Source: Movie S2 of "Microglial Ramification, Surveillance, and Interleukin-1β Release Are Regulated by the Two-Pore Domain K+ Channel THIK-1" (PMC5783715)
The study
The authors use two-photon imaging and patch clamping, mainly in acute hippocampal slices from rats and mice, to study how microglia move their processes and what role membrane currents and ATP receptors play in this.

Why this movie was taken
It is part of the basic description of microglia in untreated P12 rat hippocampal slices, before any blocker is used. Microglia are labelled with isolectin B4-Alexa 594 (red), which also labels blood vessels. The file has two parts, with title cards. Part 1: the infrared laser ablates an area about 10 µm across; a white circle appears at the moment of ablation and marks the place. Part 2: a glass pipette holds 1 mM ATP and the dye Alexa 488 (green, shows the pipette). The methods give image stacks every 30 s, 2 µm depth steps, 50-100 µm deep in the slice, at 34-36°C. A clock is printed (19:00 min in the last frame, part 2); scale bar there 20 µm.

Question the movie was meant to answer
What do microglial processes do, if anything, around a laser-damaged spot and around a local source of ATP, and over what time?

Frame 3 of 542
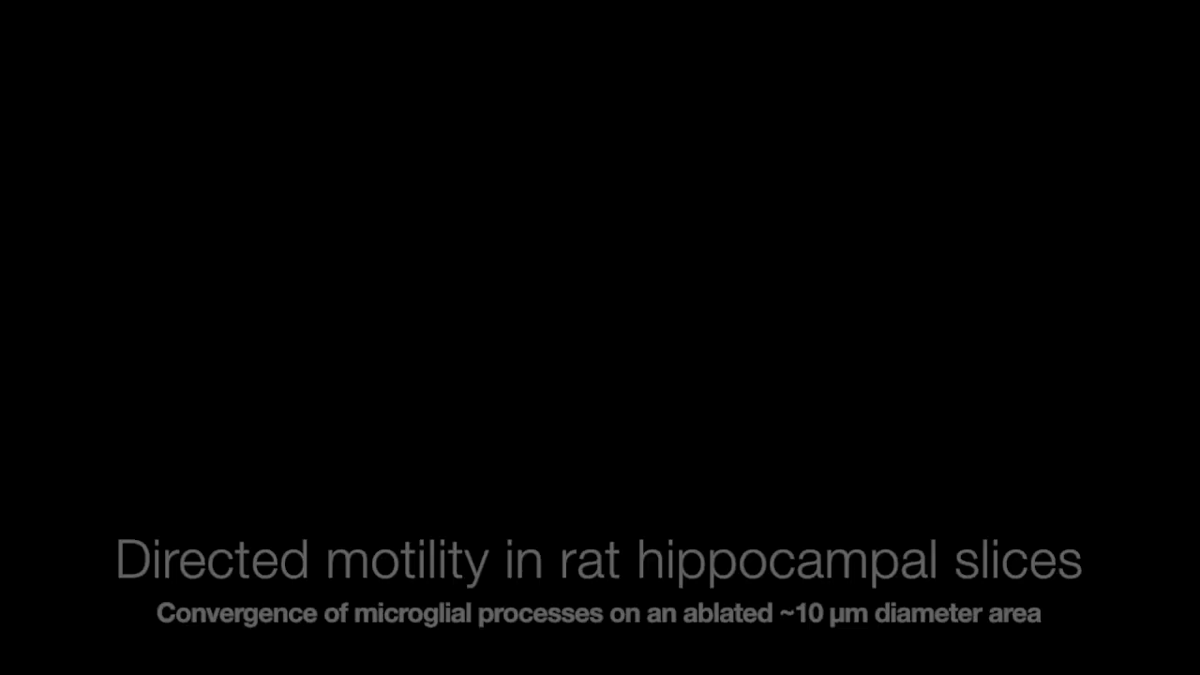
Microglia are the resident immune cells of the brain. In healthy tissue each has a small soma that stays largely in place and thin, branched processes that extend and retract continually, sampling the neurons, astrocytes and vessels nearby. Injured cells leak ATP, and other work shows that ATP and the ADP made from it by ectoenzymes act on microglial P2Y12 receptors, a Gi-coupled pathway that steers process outgrowth through the actin cytoskeleton. Processes can therefore reach a lesion in minutes without the cell body migrating, perhaps helping to wall off damage.

Here the microglia sit in an untreated P12 rat hippocampal slice, labelled with isolectin B4, which binds sugar residues on microglia and also on vessel endothelium, so not every labelled structure will be a microglial process. The first test is a laser lesion about 10 µm across, which should release a mixture of signals; the second, a pipette of ATP, asks whether that one molecule is enough to attract processes.

No tissue is visible yet. The title card announces "convergence" on the ablated area, which is the authors' conclusion; the resting state of the cells, and whether processes approach from several sides, remain to be seen.

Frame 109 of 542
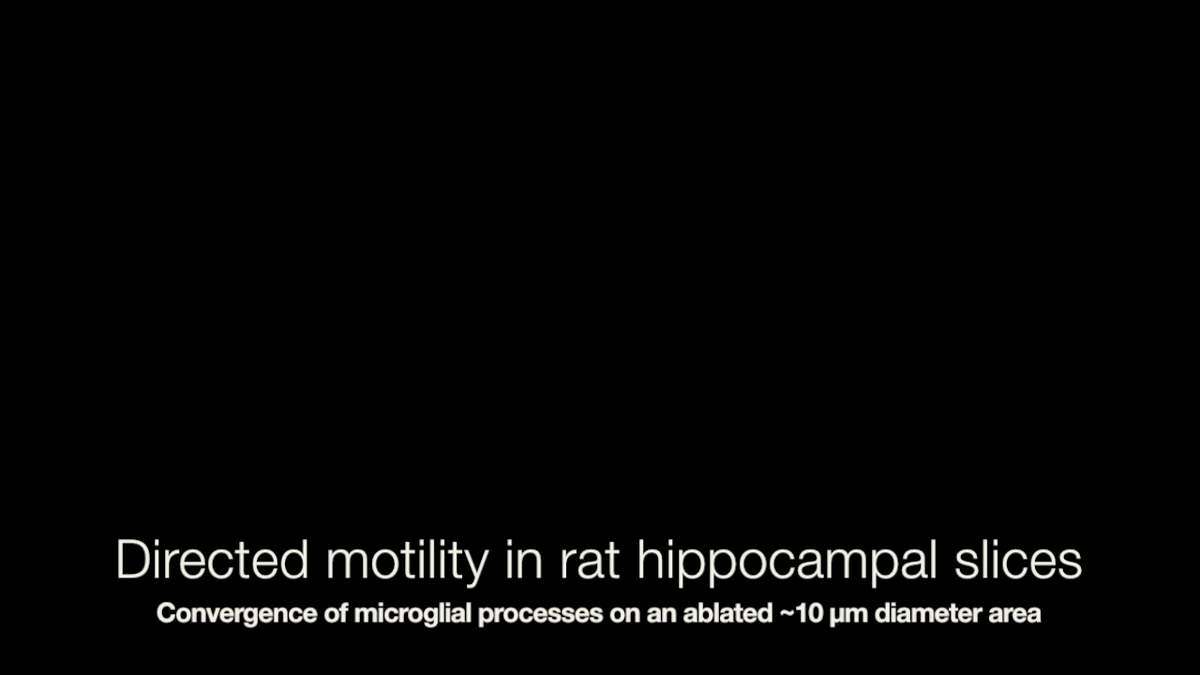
The microglia have not come into view: the title card still fills the frame, so this interval says nothing about their resting motility or their response to injury, and no experimental time can be read from it.

The card's phrase "directed motility" does set a useful test for what follows. Resting microglial processes extend and retract in all directions, so a process moving near the lesion is not by itself evidence of attraction. A directed response would need processes on different sides of the damage to bias their growth toward it after the ablation, with their somata staying roughly in place. Labelled vessels, which should not grow toward the lesion, can serve as fixed landmarks to separate process extension from drift or swelling of the slice.

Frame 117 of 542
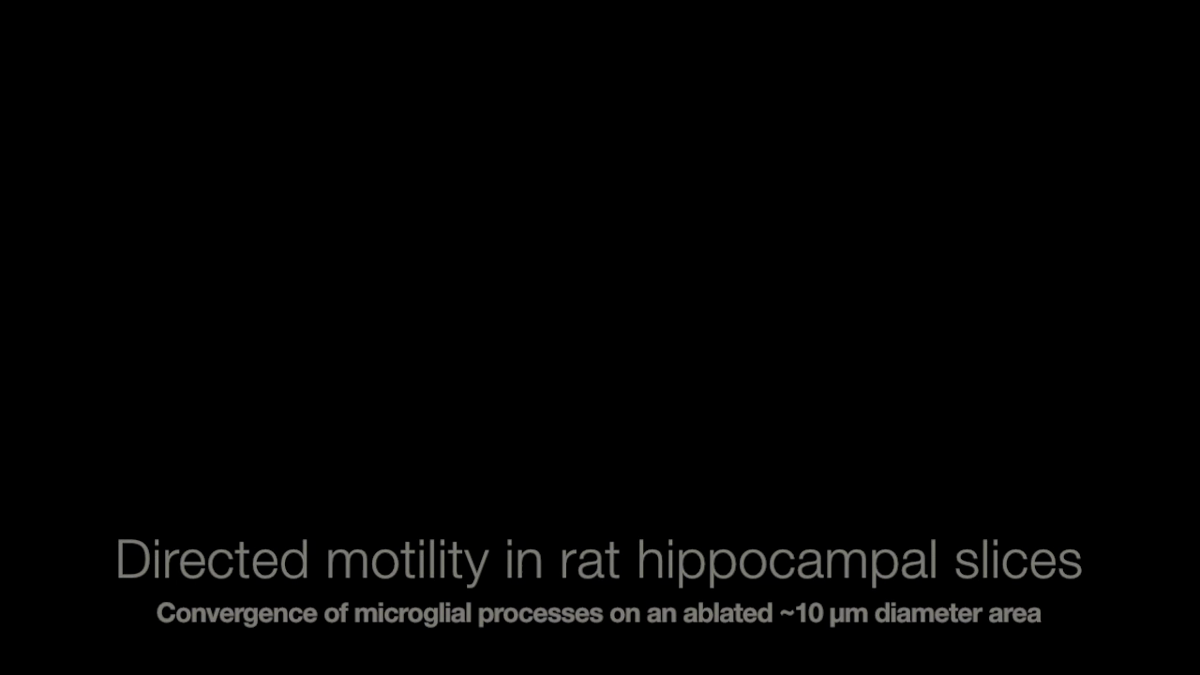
The microglia are still out of view: only the title card is fading, so nothing about their processes, the lesion or the vessels can be read from this interval, and the fade is an edit rather than a change in the tissue.

When the slice appears, the frames before the ablation mark will matter most, because they set each cell's baseline: where its soma sits, how far its branches reach and which tips are already moving. The size of the lesion also matters. A spot about 10 µm across is roughly the size of a single cell body, so it would probably act as a small, brief source of ATP and other contents spreading outward. If so, nearby processes should turn toward it before distant ones, whereas a general stimulation of the slice by the laser would raise motility without a common direction.

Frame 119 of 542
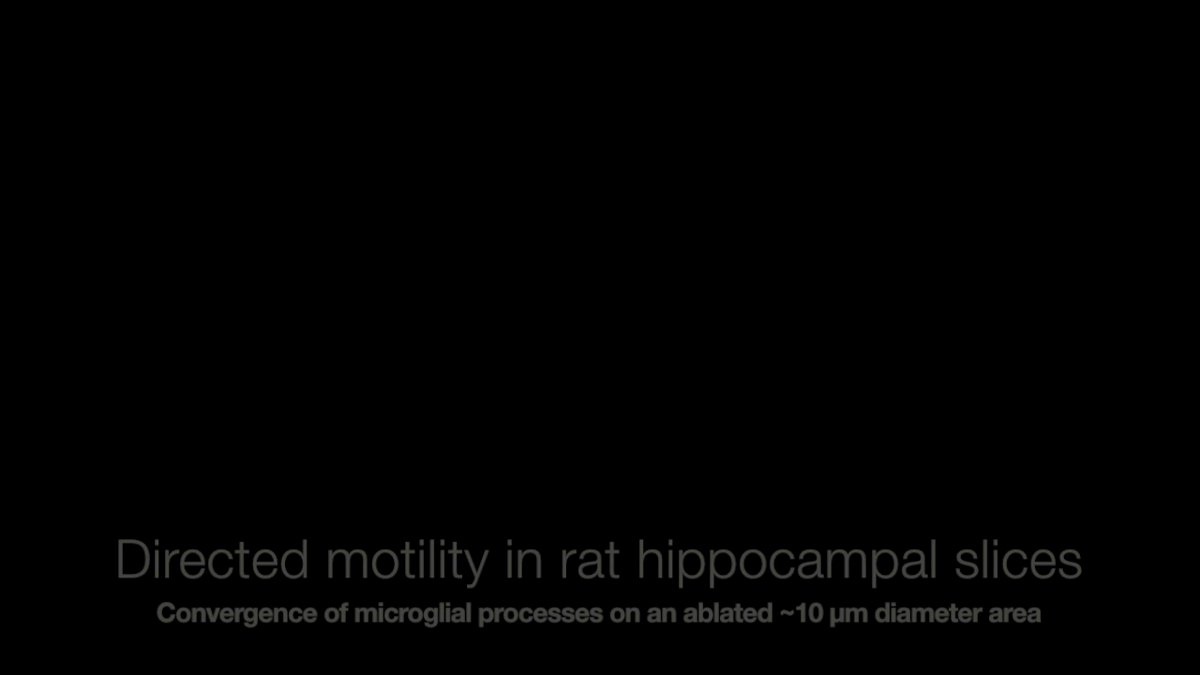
The microglia remain out of view: only the title card dims further, with no cell, vessel or ablation mark behind it even when brightened, so this interval adds nothing about their resting motility or their response to damage.

One limit on timing is worth keeping in mind once the slice appears. With a stack taken every 30 s, the spread of ATP from a lesion this small would probably be largely missed, since a small molecule diffuses over tens of micrometres of tissue within seconds and ectoenzymes break it down. Process extension is much slower; in other studies tips advance at roughly a few micrometres per minute, so it should be resolved across successive stacks. Any lag before processes turn toward the damage would then reflect receptor signalling and actin remodelling, or continued release from injured cells, more than the travel time of the first ATP.

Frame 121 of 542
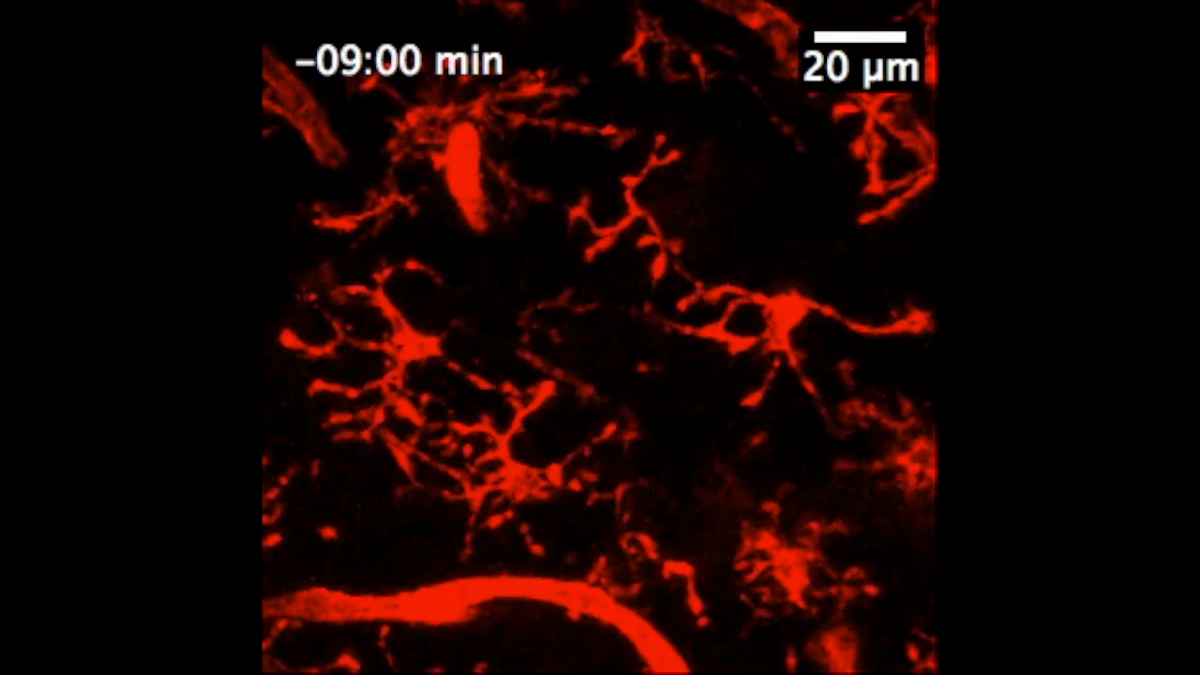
Nine minutes before the ablation (the clock reads −09:00), the microglia are ramified, as expected of surveying cells. Several compact somata sit roughly 35-70 µm apart, each sending branched processes about 20-30 µm into the surrounding tissue. The arbors point in many directions with no shared target, so this is the unbiased layout against which a response can be judged. The unlabelled spaces between them are not empty; they hold neurons, astrocytes and neuropil that the lectin does not stain.

Many processes end in swollen tips, notably on the left-hand and right-hand cells. In other studies such bulbs can be actin-rich leading ends or phagocytic cups, common in the young brain, but a single time point cannot show whether these are extending, retracting or engulfing.

The smooth, unbranched tube below the cells, about 8 µm wide, is probably a capillary and offers the fixed landmark proposed earlier. No motility can be read yet.

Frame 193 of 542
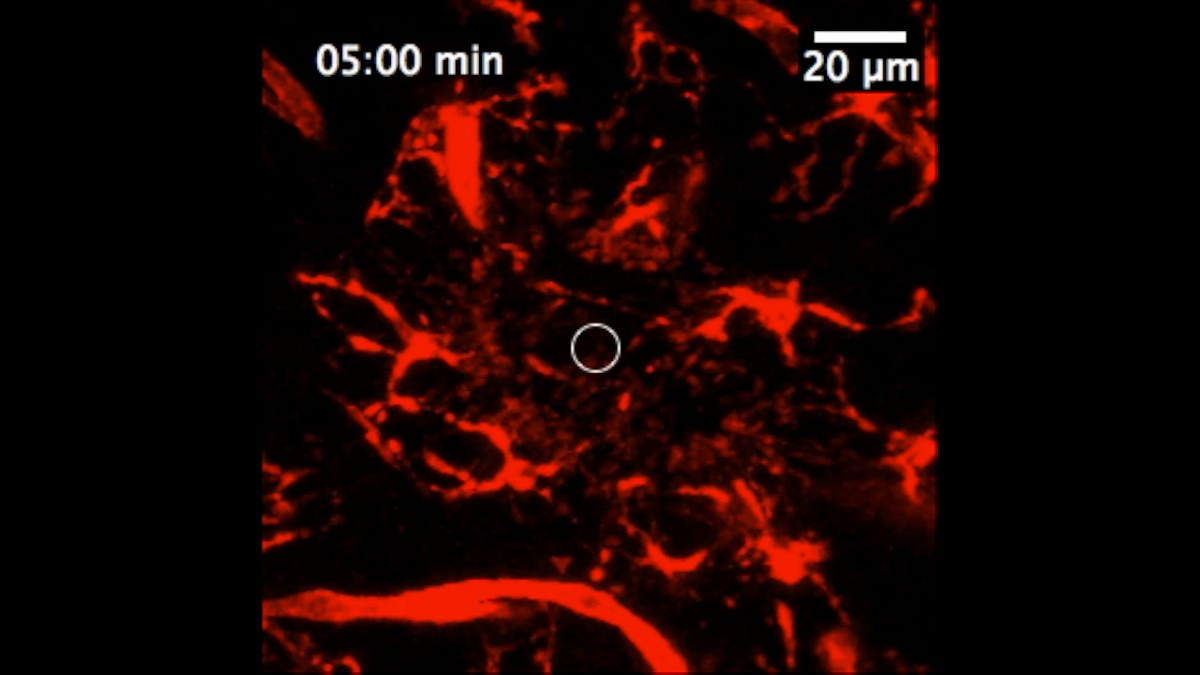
Microglia on several sides of the lesion are now sending out fine processes toward it, within minutes of the ablation. During the nine minutes before, they surveyed without a common target: bulb-ended tips moved, some branches lengthened and others withdrew, so part of the arbor simplification predates the injury. By 1-2 min, fine speckled projections appear around the neighbouring cells, 25-35 µm out; by 5 min they form a loose, incomplete ring, densest about 22 µm from the lesion's centre, which is still nearly empty. The somata and capillary stay within about 1 µm sideways, and no drift would add membrane on several sides of one point.

The response is built from new projections, not from the nearest existing tips. A thin, beaded process that ended close to the mark before ablation shortens and breaks up instead, perhaps damaged by the laser or retracted.

The speckles are probably many thin process tips and shafts, only partly resolved. Receptor signalling at P2Y12 could polarise actin assembly toward ATP/ADP from damaged cells; in mouse cortical slices, blocking or deleting P2Y12 abolishes the response to a laser lesion (PMC7769883). Some branches facing away, such as those of the right-hand cell, thin or shorten, though shifts in depth could contribute.

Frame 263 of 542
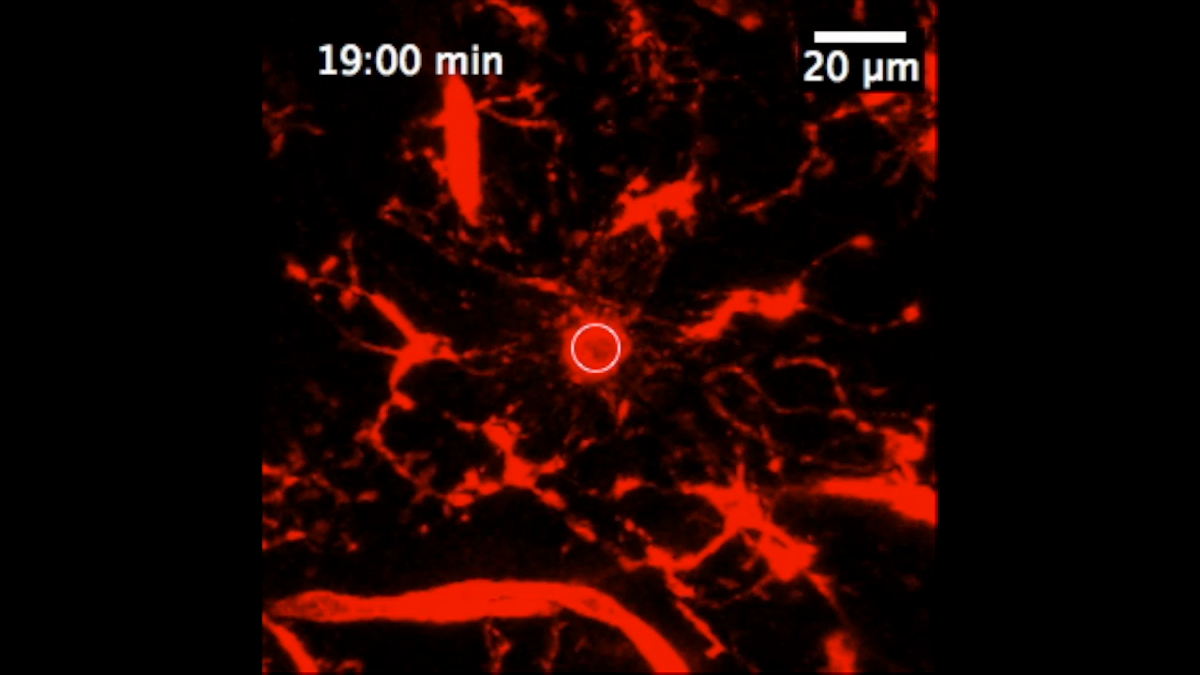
The microglia complete a convergent response: processes from several cells close in on the lesion and pack onto it, while the somata stay in place. The densest band of tips lies about 22 µm from the lesion's centre at 5 min, 16 µm at 9 min and 6-7 µm, near the lesion edge, at 12 min. The front therefore advances at about 1.5 µm/min and then at about 3 µm/min, although crowding into a smaller area may exaggerate the speed-up. Actin-driven extension would fit; in mouse cortical slices cytochalasin D blocks this movement (PMC7769883).

At 12-13 min the tips form a shell around a dimmer core, which then fills to about the rim's level by 15-17 min. Tips probably enter the damaged area rather than stopping at its edge, though tips covering it from above or below, or debris binding the lectin, would look similar. The mass stays about 15 µm across from 14 min.

Behind the tips, the speckled zone clears, leaving thin radial shafts; such sustained guidance probably needs continued ATP release. Above the lesion, a thin branched process becomes a compact labelled body by 8-10 min, perhaps a soma coming into view: one vessel fades while another appears, which indicates a slow depth shift. The right-hand cell's new bulb-tipped branch, growing away from the lesion, may be resumed surveillance or part of that shift.

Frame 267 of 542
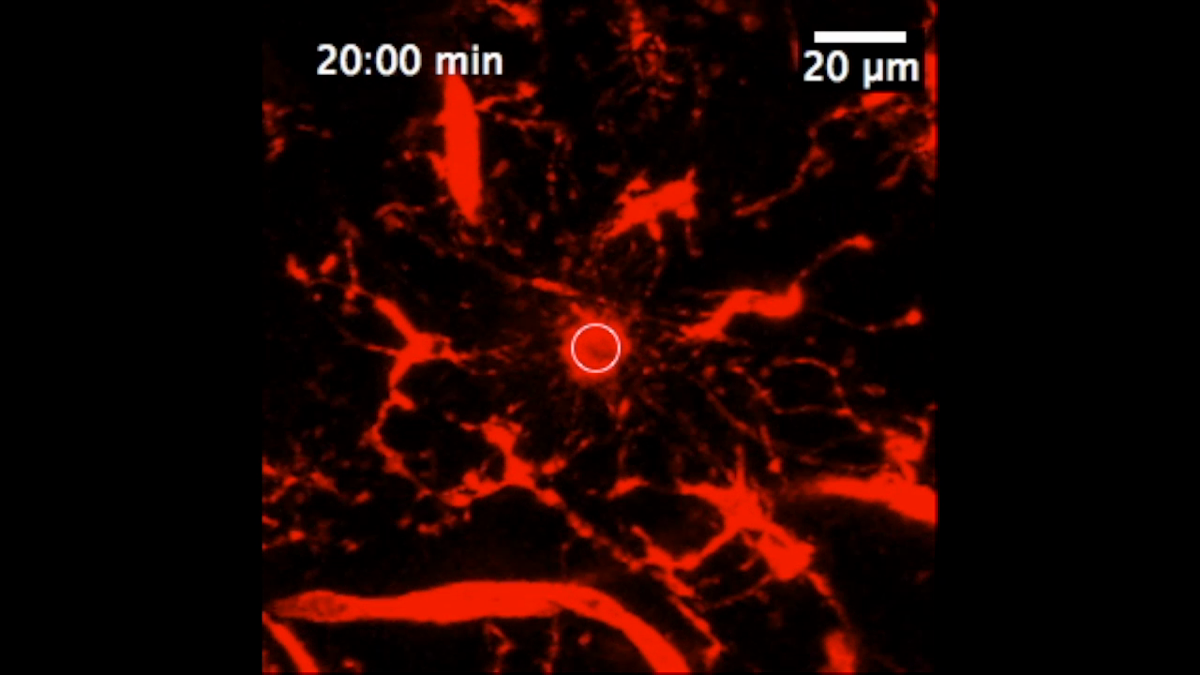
The microglia hold their processes on the lesion between 19 and 20 min: the packed mass keeps its size and density, thin radial shafts still link it to the surrounding arbors, and the somata and capillary stay put. A front moving at the earlier 1.5-3 µm/min would have shifted visibly in a minute, so the tips have stopped closing in; the mass has kept its size since about 14 min. They have neither withdrawn nor compacted further, which fits contact or a local signal retaining them. Whether they seal off the damage or take up debris cannot be told from the lectin signal.

The cells are not frozen. Fine projections between the upper cell and the lesion rearrange, and small branches of the lower cells change shape, so local remodelling probably continues while the overall convergence is stable. The right-hand cell's outward bulb barely moves, giving no further support for renewed surveillance there.

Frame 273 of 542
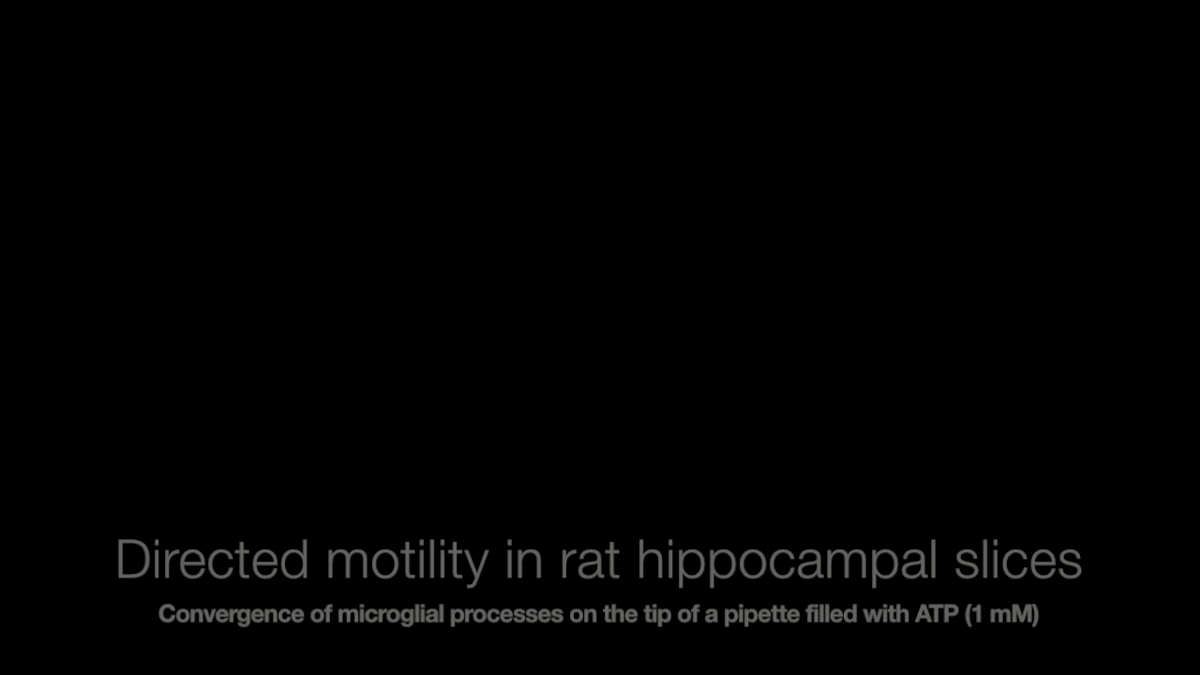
The microglia show no further change: the last lesion view stays at 20:00 with the process mass still in place, and the recording then gives way to the title card for the ATP test. The lesion experiment therefore ends with processes retained at the damage, and whether they later withdraw is unknown.

The next test separates ATP from the mixture that injured cells release. A pipette holding 1 mM ATP should act as a lasting source, with diffusion and ectoenzymes setting up a gradient of ATP and its product ADP, the stronger P2Y12 agonist in other work. If this gradient is enough, processes from several cells should converge on the tip at roughly the lesion pace of 1.5-3 µm/min, with somata staying put. Pipette entry can itself damage cells and release ATP, so convergence alone would not exclude injury signals without an ATP-free pipette for comparison.

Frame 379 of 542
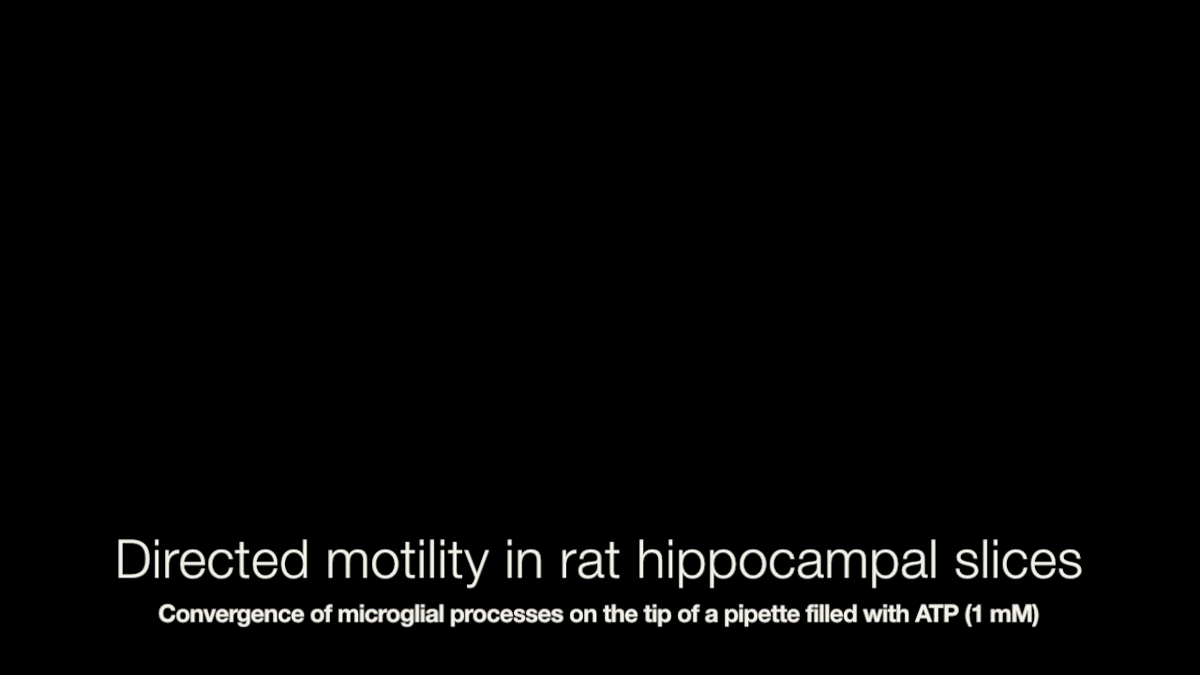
The microglia are out of view throughout this interval: only the title card for the ATP test is shown, so nothing can be read about their resting arbors or any response to the pipette. Its word "convergence" is again the authors' conclusion.

One point will help in judging the next sequence. Alexa 488 shows where the pipette lies, but it does not report the ATP gradient the cells sense. Unlike the dye, ATP is degraded by ectoenzymes as it spreads, so the effective signal probably falls off more steeply than any dye seen in the tissue. A pipette that keeps leaking would also hold this gradient in place, whereas a lesion's release may fade. If sustained ATP is what guides and retains tips, processes should keep arriving and accumulating at the pipette opening rather than along its whole shaft, where physical damage would be the likelier attractant.

